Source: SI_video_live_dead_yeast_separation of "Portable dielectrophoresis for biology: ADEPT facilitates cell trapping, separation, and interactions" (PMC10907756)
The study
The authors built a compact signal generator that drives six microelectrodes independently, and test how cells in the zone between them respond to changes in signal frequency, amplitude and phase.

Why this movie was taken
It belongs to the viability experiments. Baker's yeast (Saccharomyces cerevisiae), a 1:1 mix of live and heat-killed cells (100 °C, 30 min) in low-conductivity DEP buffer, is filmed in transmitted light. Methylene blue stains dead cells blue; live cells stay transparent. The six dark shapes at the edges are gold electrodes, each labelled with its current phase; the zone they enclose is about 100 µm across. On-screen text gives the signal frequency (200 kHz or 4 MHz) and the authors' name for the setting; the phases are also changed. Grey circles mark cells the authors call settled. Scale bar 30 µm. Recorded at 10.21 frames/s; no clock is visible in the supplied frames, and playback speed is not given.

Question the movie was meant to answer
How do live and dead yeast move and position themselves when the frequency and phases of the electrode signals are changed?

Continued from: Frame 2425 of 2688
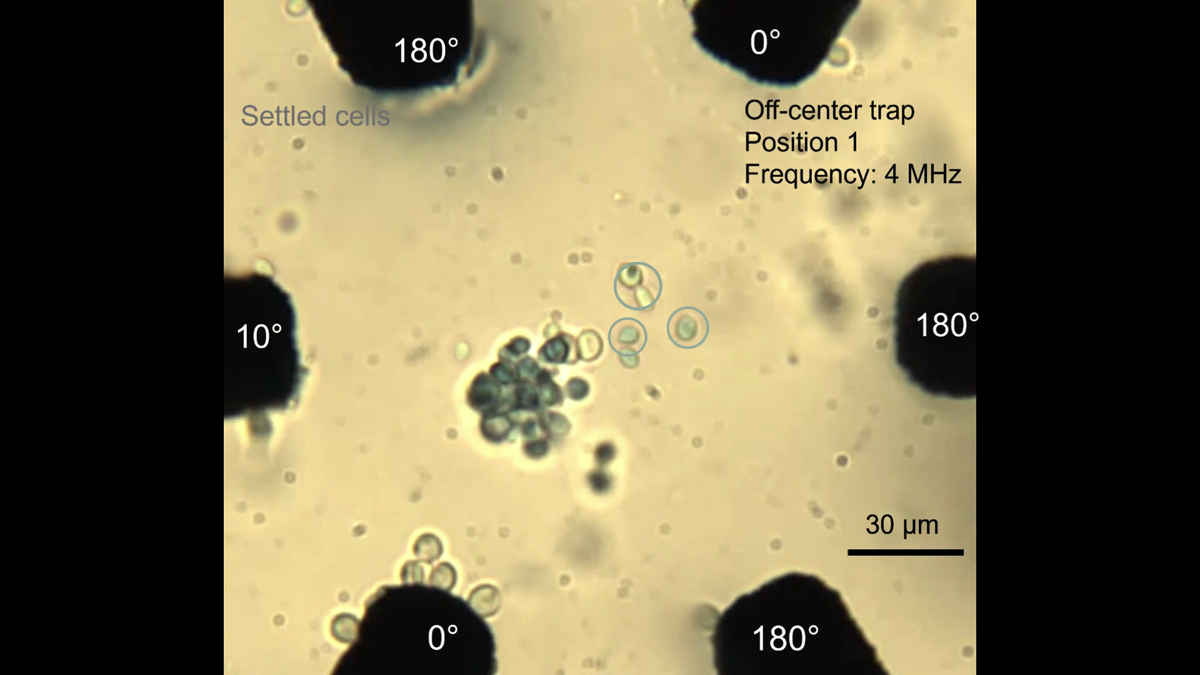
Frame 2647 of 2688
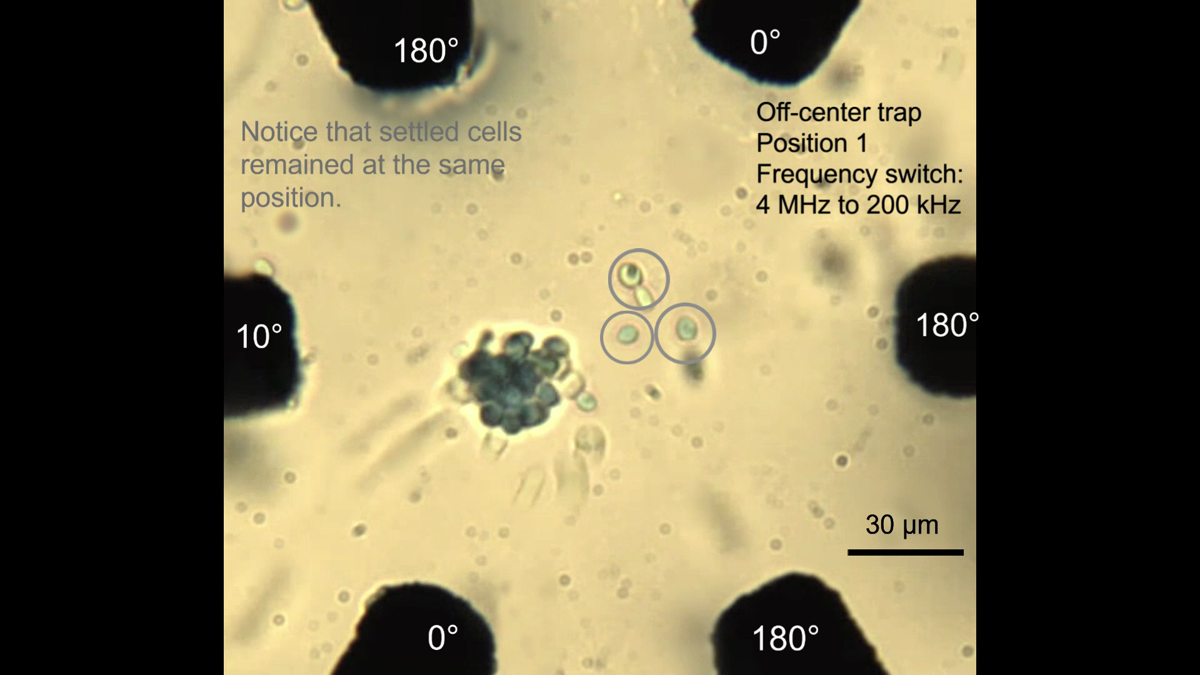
The live yeast let go of the electrodes, probably because returning to 200 kHz reverses the force on them. Their membranes probably block current again, so positive DEP becomes negative DEP and mixing resumes. Clear cells keep their places on the lower 0° electrode and under the 10° electrode for about 3 s after the label changes, so the signal probably switched later than its label. Then all of these leave within about half a second, and pale cells streak toward the aggregate from both sides, at 60 µm/s or more if they come from the lower 0° electrode. So synchronous a departure points to the field and rules out firm adhesion for them, and such reversibility suggests intact membranes. One small pale cell on the 10° electrode's far edge stays.

Beforehand, at 4 MHz, the dark pair docks and the creeping faintly stained cell slides about 16 µm to the rim at roughly 1 µm/s, so friction had only delayed it. After the switch the dead-cell aggregate packs tighter, and the large pale cell probably merges into its rim. The circled cells do not move.

A dark cell, apparently from the drifting clump, heads past the trap toward the old centre, so flow probably persists.

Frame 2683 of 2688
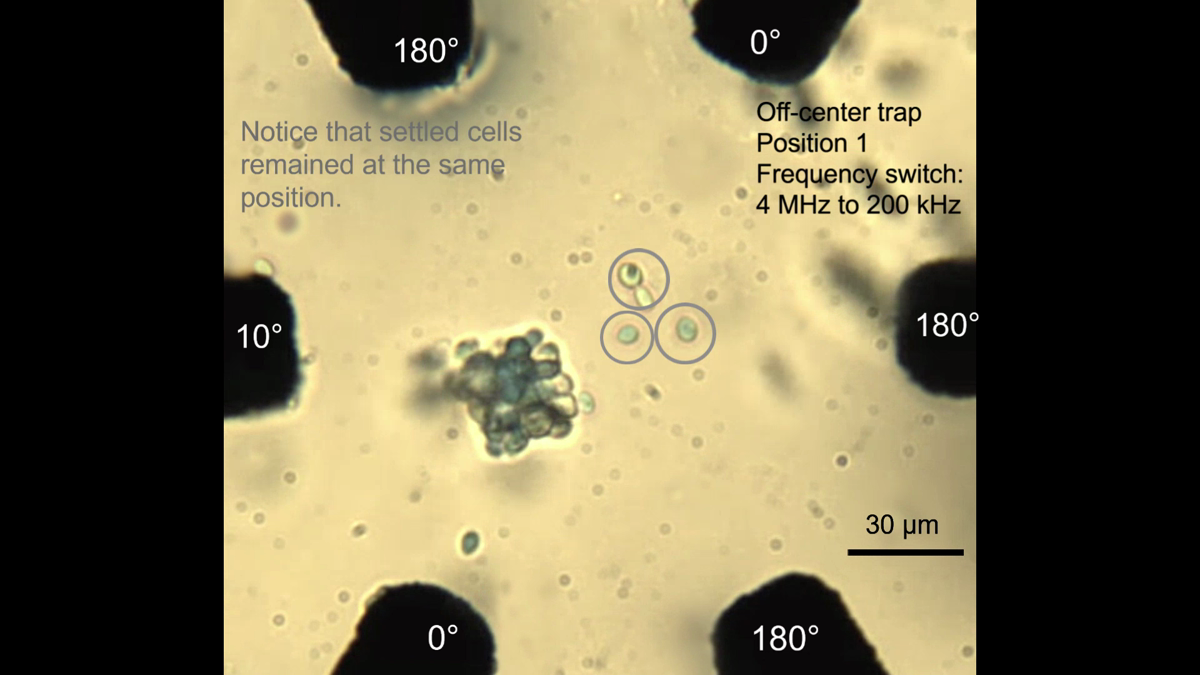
The live yeast rejoin the dead in one trap, completing the reversal of sorting at 200 kHz. Clear cells reach the aggregate within about 0.6–1.2 s, and a last one slides into the rim facing the old centre by about 2.4 s. They then stay, so both populations are again under negative DEP. Pale cells line much of the rim around a stained core, probably because the dead arrived first, and the pile rearranges to fit them, looking less dense.

A blurred dark clump approaches from the 10° side at roughly 10–20 µm/s and docks. Other cells still evade the trap: a stained cell sweeps alongside the lower 0° electrode at nearly 30 µm/s, then nearly stops. Blurred dark cells also stream and elongate between the upper 0° and right 180° electrodes, from field-aligned chaining, motion blur or both. Field-driven flow probably strengthened at 200 kHz, outpacing DEP at some heights.

The circled cells and the pale one on the 10° electrode's edge do not move, so adhesion, clear and stained alike, exempts them. It is not absolute: the lone pale cell that had kept its place beside the trap vanishes from its spot about a second after the switch, as a pale cell appears on the adjacent rim. It was probably pulled or knocked free.

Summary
The field sorts yeast by how strongly they polarise relative to the buffer. Intact membranes and ion-rich cytoplasm make the live cell's response frequency-dependent. Dead cells, leaky and probably ion-depleted, mostly moved as if under negative DEP at both frequencies. Phase sets where the weak-field trap lies.

Taking 10.21 frames/s as real time, clear and stained cells packed together centrally at 200 kHz by 33 s. A phase change moved the aggregate at about 67 s, at about 20 µm/s. Within about 2–6 s of the change to 4 MHz near 86 s, clear cells peeled off the aggregate and docked on an electrode while stained cells stayed trapped. Phase swaps near 118 s and 209 s moved the mostly dead aggregate across the zone and back, at roughly 5–8 µm/s. Friction repeatedly split it, but it reunited by 227 s. Returning to 200 kHz released the clear cells together near 259 s, about 3 s after the label changed, and they rejoined the dead within seconds. Adhesion exempted some cells, and flow probably carried others.

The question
The movie answers this clearly in direction, but only partly in mechanism and efficiency. At 200 kHz, live and dead cells share one trap (frames 337–877, 2683). At 4 MHz, most clear cells sit at electrodes while stained cells occupy the trap (1213–2425); their journey outward is visible at about 886–941. Phase changes reposition the trap: 691–697 at 200 kHz, 1219–1519 and 2161–2317 at 4 MHz. Reversal at 2647–2683 is the strongest evidence that frequency controls sorting of the same cells. The authors' other viability movie shows similar sorting at 4 MHz. In other work, live baker's yeast separated from heat-killed yeast best near 5 MHz in stained medium, with the window depending on buffer conductivity (PMC8001765). A few pale cells stayed with the dead, some dark cells drifted out of the trap, and there are no counts. Polarisability was inferred, voltage and flow were not measured, labels did not always match the switches, and repeated images make speeds over a few frames approximate.

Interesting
1. A large pale cell stayed with the dead at 4 MHz and later moved toward their trap. It may have a compromised membrane without heavy dye uptake, or have been dragged by neighbours. Confidence is low. Propidium iodide co-staining and electrorotation of isolated pale cells could distinguish these.

2. Adhesion varied among neighbouring cells, clear and stained alike: some never moved, others crept after delays, and one pale cell held for the whole movie until the final return to 200 kHz. This could reflect wall adhesins, heat-altered walls or simply floor contact time. The variation is clear; its cause is unknown. Adhesin mutants, coated floors and varied settling times could test it.

3. Clear cells remained largely unstained after up to about 170 s at electrodes, then reversed promptly. Their membranes probably survived strong fields; confidence is moderate, since dye entry may be slow. One adherent, initially clear cell looks slightly tinted in later frames, though focus or orientation could explain that. Time-lapse membrane dyes and recovery plating, with no-field controls, could test for damage.

